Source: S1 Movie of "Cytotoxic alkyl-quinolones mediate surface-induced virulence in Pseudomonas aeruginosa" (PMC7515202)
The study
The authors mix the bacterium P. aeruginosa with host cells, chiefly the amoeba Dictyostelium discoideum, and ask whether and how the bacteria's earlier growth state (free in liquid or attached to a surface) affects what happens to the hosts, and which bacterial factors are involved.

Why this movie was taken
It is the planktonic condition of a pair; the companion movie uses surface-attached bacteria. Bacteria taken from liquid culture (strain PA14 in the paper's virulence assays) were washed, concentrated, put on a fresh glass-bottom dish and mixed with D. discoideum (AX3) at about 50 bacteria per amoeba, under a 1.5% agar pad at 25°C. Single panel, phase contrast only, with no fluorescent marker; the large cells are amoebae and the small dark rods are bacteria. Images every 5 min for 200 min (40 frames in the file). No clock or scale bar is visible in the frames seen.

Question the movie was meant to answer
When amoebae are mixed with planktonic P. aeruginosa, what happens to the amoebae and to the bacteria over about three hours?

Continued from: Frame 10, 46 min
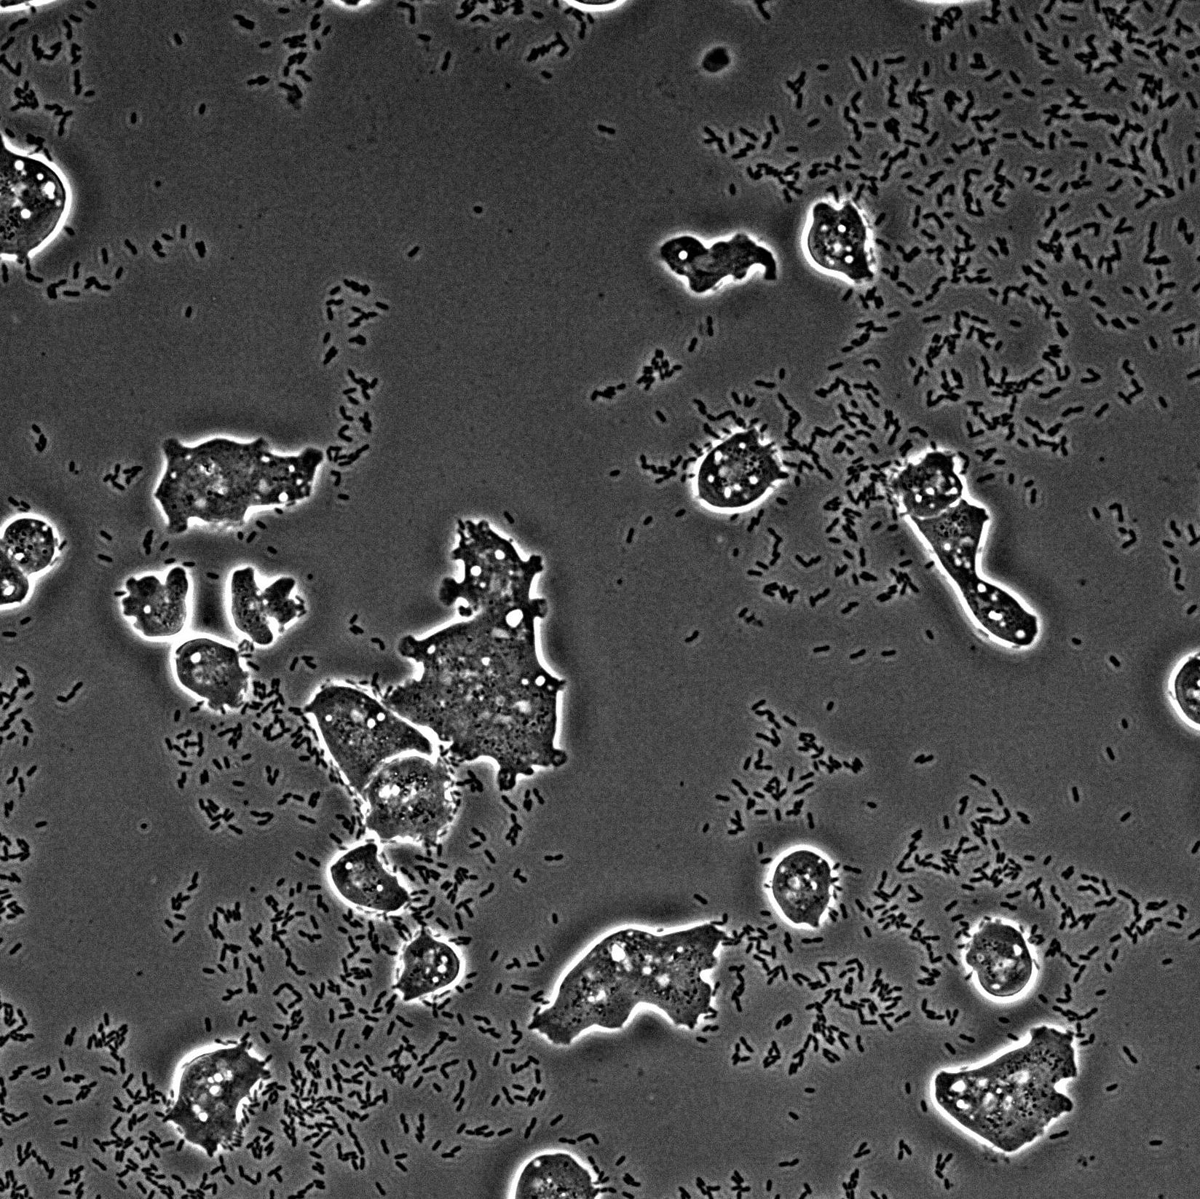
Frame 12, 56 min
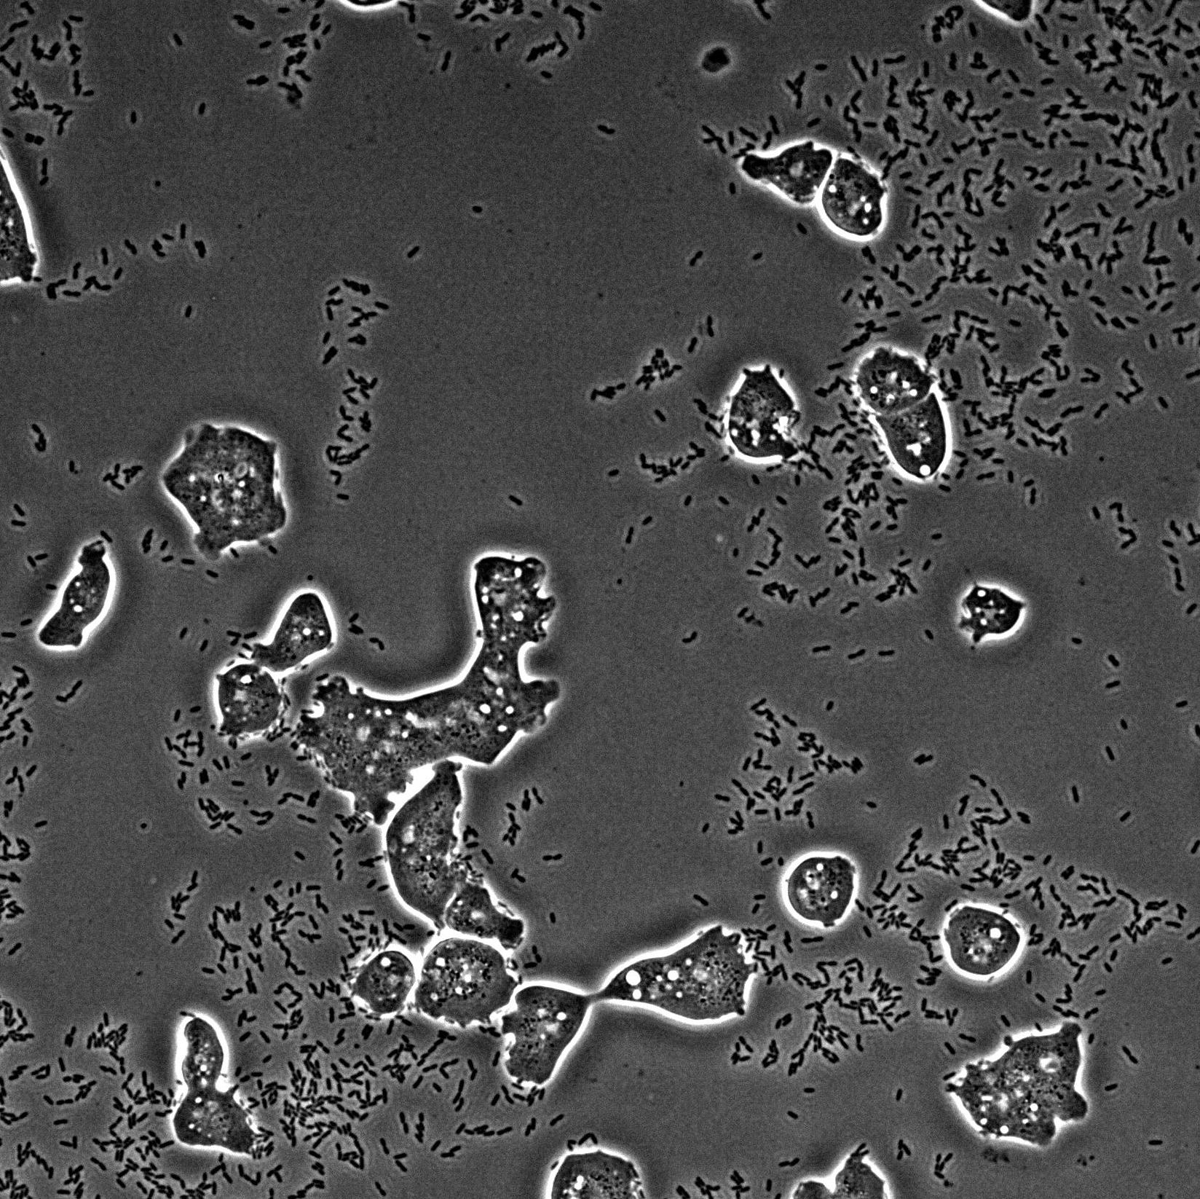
The amoebae are still feeding, and several are pulling themselves apart. The long cell near the dense lawn drew its rear into a thread by 51 min and had lost it by 56 min; the fragment sits alone with spiky projections, while the parent has recoiled into a compact cell. The central amoeba now has two bodies crawling apart on a narrow neck, probably because opposing fronts pull harder than the cortex between them can hold. The largest amoeba's lobe had almost pinched off at 51 min, but its neck then widened again while a ragged front spread into nearby rods. Necking is therefore reversible until the bridge breaks.

The mirror-image cells seen at 46 min have moved apart, one crawling well away, which supports cytokinesis. The group below the largest amoeba has moved deeper among the rods. Two cells at the lower right are now round and smooth but still shift position, so premitotic rounding or a pause is as plausible as poisoning. I see no lysis, and ungrazed rods hardly change.

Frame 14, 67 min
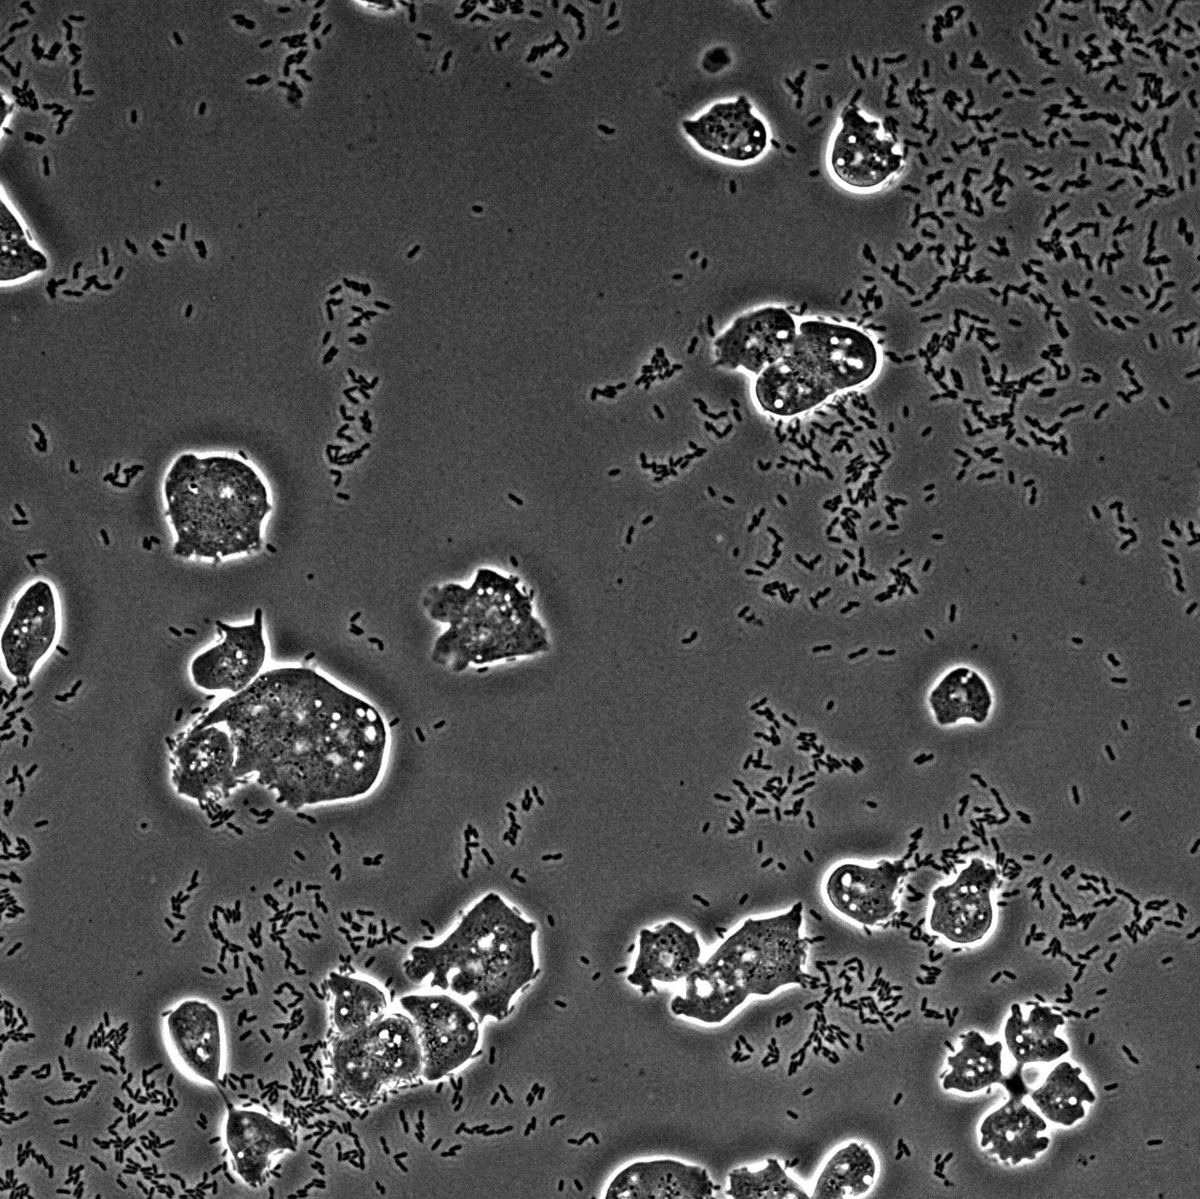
An amoeba at the lower right appears to have divided into four at once. It pulled into a compact body with short spikes all round by 62 min, and by 67 min it was four similar lobes with ruffled outer edges, still meeting at a small central hub. Such symmetry fits multipolar cytokinesis in a cell with at least two nuclei, each giving two daughters: furrows pinch inward while actin-rich poles crawl outward. Nuclei aren't visible, and the hub has not yet been severed.

Tearing continues alongside. The largest amoeba's lobe thinned to a thread by 62 min and crawls free by 67 min, while the main body has rounded its rear and turned back toward rods. The central amoeba's neck has also broken, and the lower-left cell now hangs on a thread.

The two round cells noted at 56 min have repolarised with ruffled fronts among the rods, without dividing, so they were probably pausing rather than poisoned or entering mitosis. No amoeba visibly lyses, and ungrazed bacteria hardly change.

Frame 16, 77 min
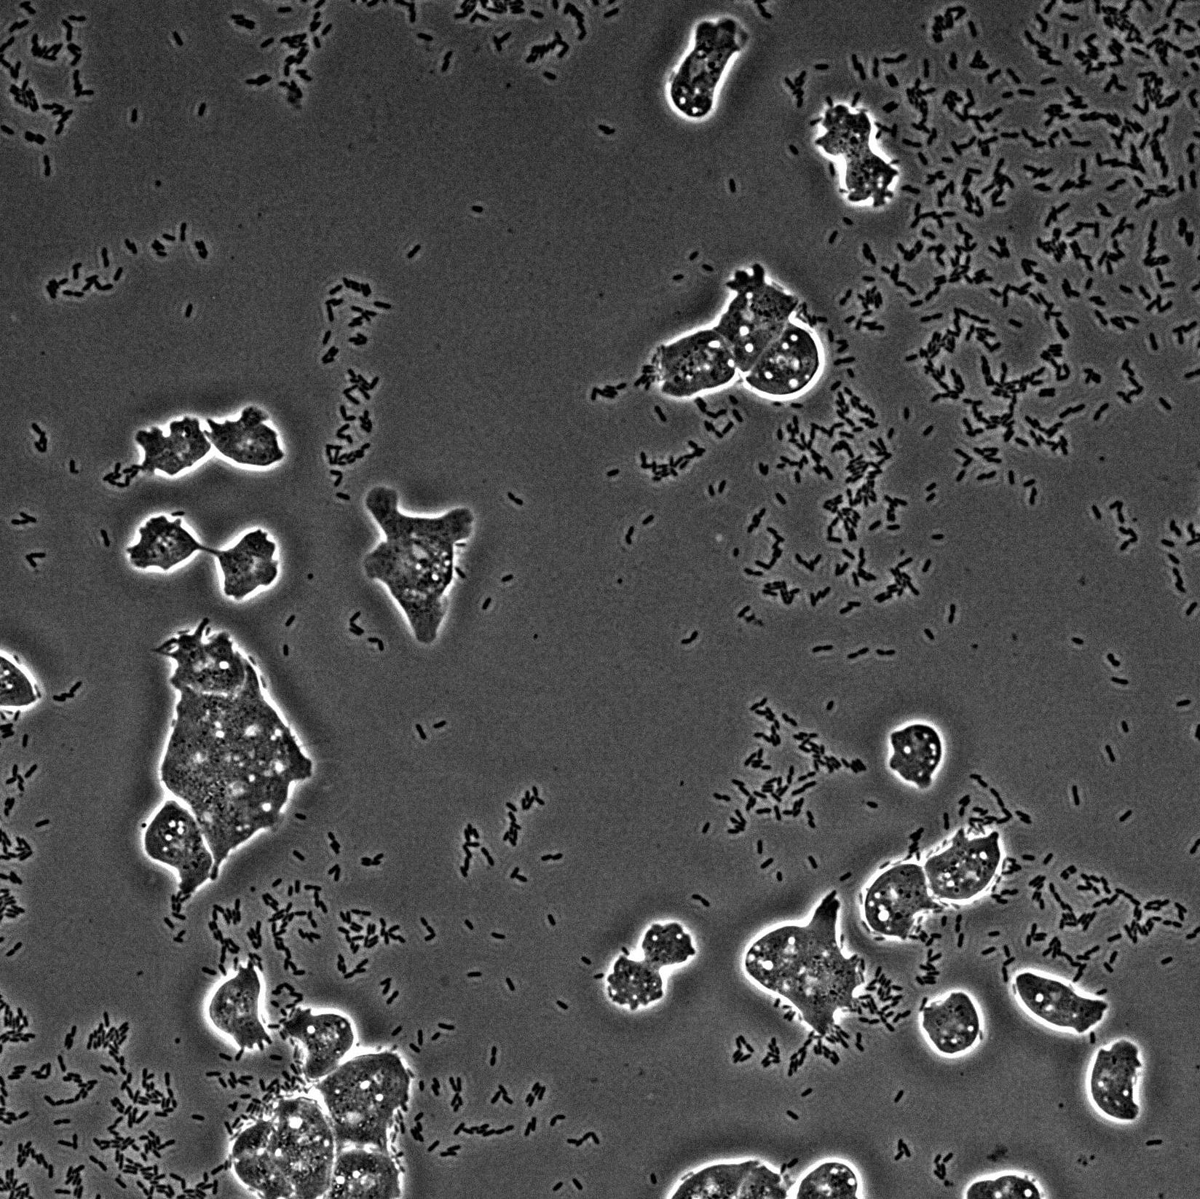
The amoebae are now dividing in a burst, so they are healthy enough to complete their cell cycle while exposed to the bacteria. The lower-right foursome has finished: its hub was gone by 72 min and all four daughters crawl independently, confirming multipolar cytokinesis rather than tearing. The squarish, spiky cell above the largest amoeba repeated this, making four ruffled lobes by 72 min and two separated pairs by 77 min, one still joined by a thin bridge and the other by a short neck. The links evidently break at different times.

Two smaller cells, one beside the dense lawn and one toward the lower middle, were round with short spikes at 72 min and two-lobed by 77 min. This sequence fits mitotic rounding followed by bipolar cytokinesis, so rounding here does not signal poisoning. The division timing may reflect partial synchrony or chance.

The lower-left thread has also broken. The largest amoeba stays undivided but keeps reshaping, with smaller cells pressed against it. Ungrazed rods are now slightly longer than at 41 min, so the bacteria are starting to grow, though far too slowly to offset grazing. No amoeba visibly lyses.

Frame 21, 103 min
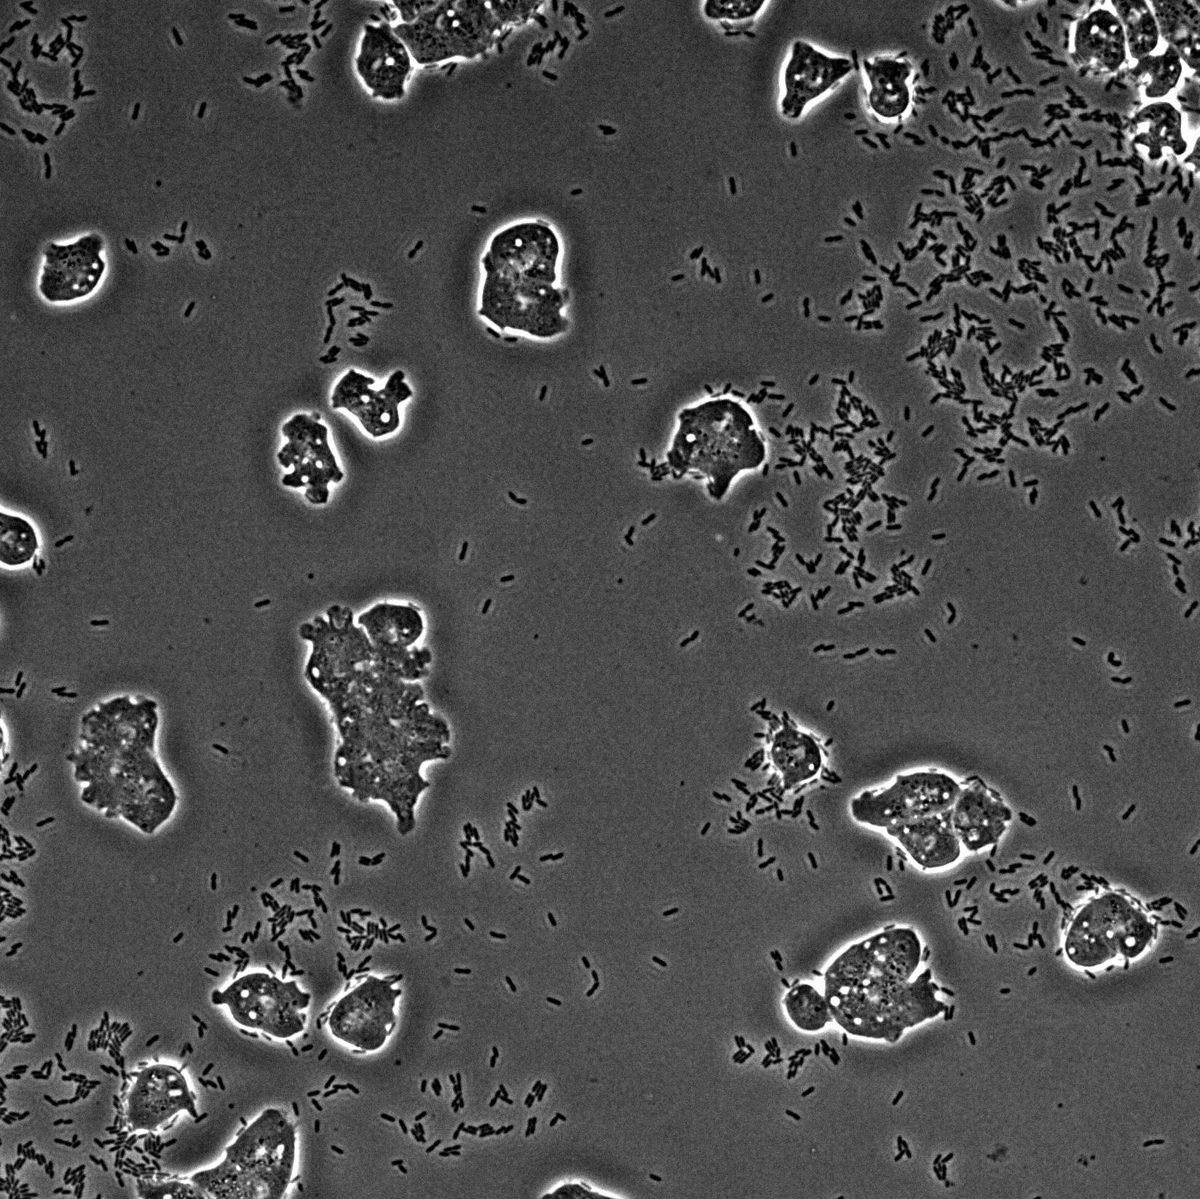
The largest amoeba has now divided, so even this giant completes mitosis and cytokinesis among the bacteria. Its polarity collapsed by 87 min into a disc fringed with short spikes, and its conspicuous bright vacuoles had largely vanished; in other work Dictyostelium suppresses endocytosis in early mitosis (PMC7156592). By 92 min one furrow was cutting in from the edge while a separate gap opened near the opposite side. By 97 min these had joined, leaving two unequal cells with smooth inner faces and ruffled outer margins. Multinucleate Dictyostelium is known to divide by one-sided furrows that join (PMC7349700), so the giant was probably multinucleate and each part probably inherits several nuclei.

The lobe torn off the giant at 67 min crawled over the lower end of the long-surviving rod strip, clearing it, then rounded up by 97 min and had split into two ruffled daughters by 103 min. That fragment therefore very probably carried at least one nucleus, so tearing can produce viable, dividing cells. The earlier daughter pairs have separated.

Ungrazed rods are growing slowly: those trackable since 41 min are over a third larger, and patches now hold side-by-side sisters. I see no lysis.

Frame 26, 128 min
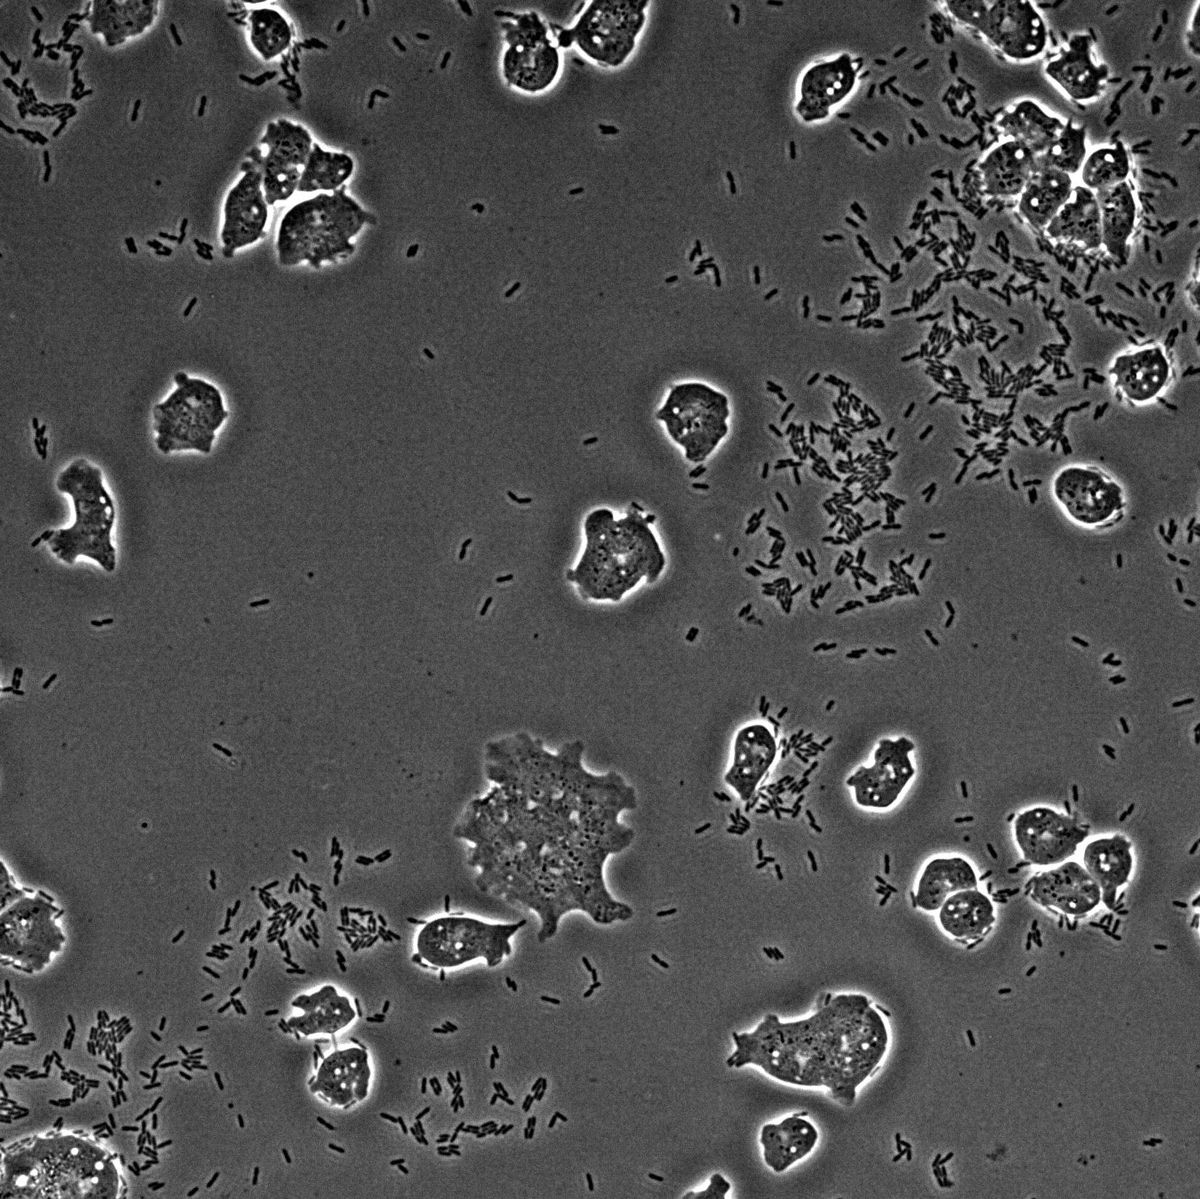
The amoebae are now hunting out leftover prey as well as the dense lawn. In the upper left, a small daughter cell reached an isolated patch of rods by 108 min and lay over part of it at 113 min, with other amoebae arriving beside it. Together they covered the site at 118 min, and by 123 min the ground they left was almost bare, so the patch was very probably eaten within about fifteen minutes. At the dense lawn, a packed front of roughly eight cells has crawled in from the upper edge, and only sparse rods remain behind it.

The giant amoeba has remodelled without splitting again. At 118 min it trailed a long process, then drew in that process and a stalked lobe, and by 128 min was one broad, scalloped sheet. It covers another former rod patch, so uptake there is unproven.

Division continues: a lower-left cell, round and spiky at 123 min, is now two cells on a thin bridge, as in cytokinesis. Ungrazed rods keep growing, with isolated ones about a fifth larger than at 103 min and lawn rods lying in tight sister arrays, but I see no amoeba lysis.

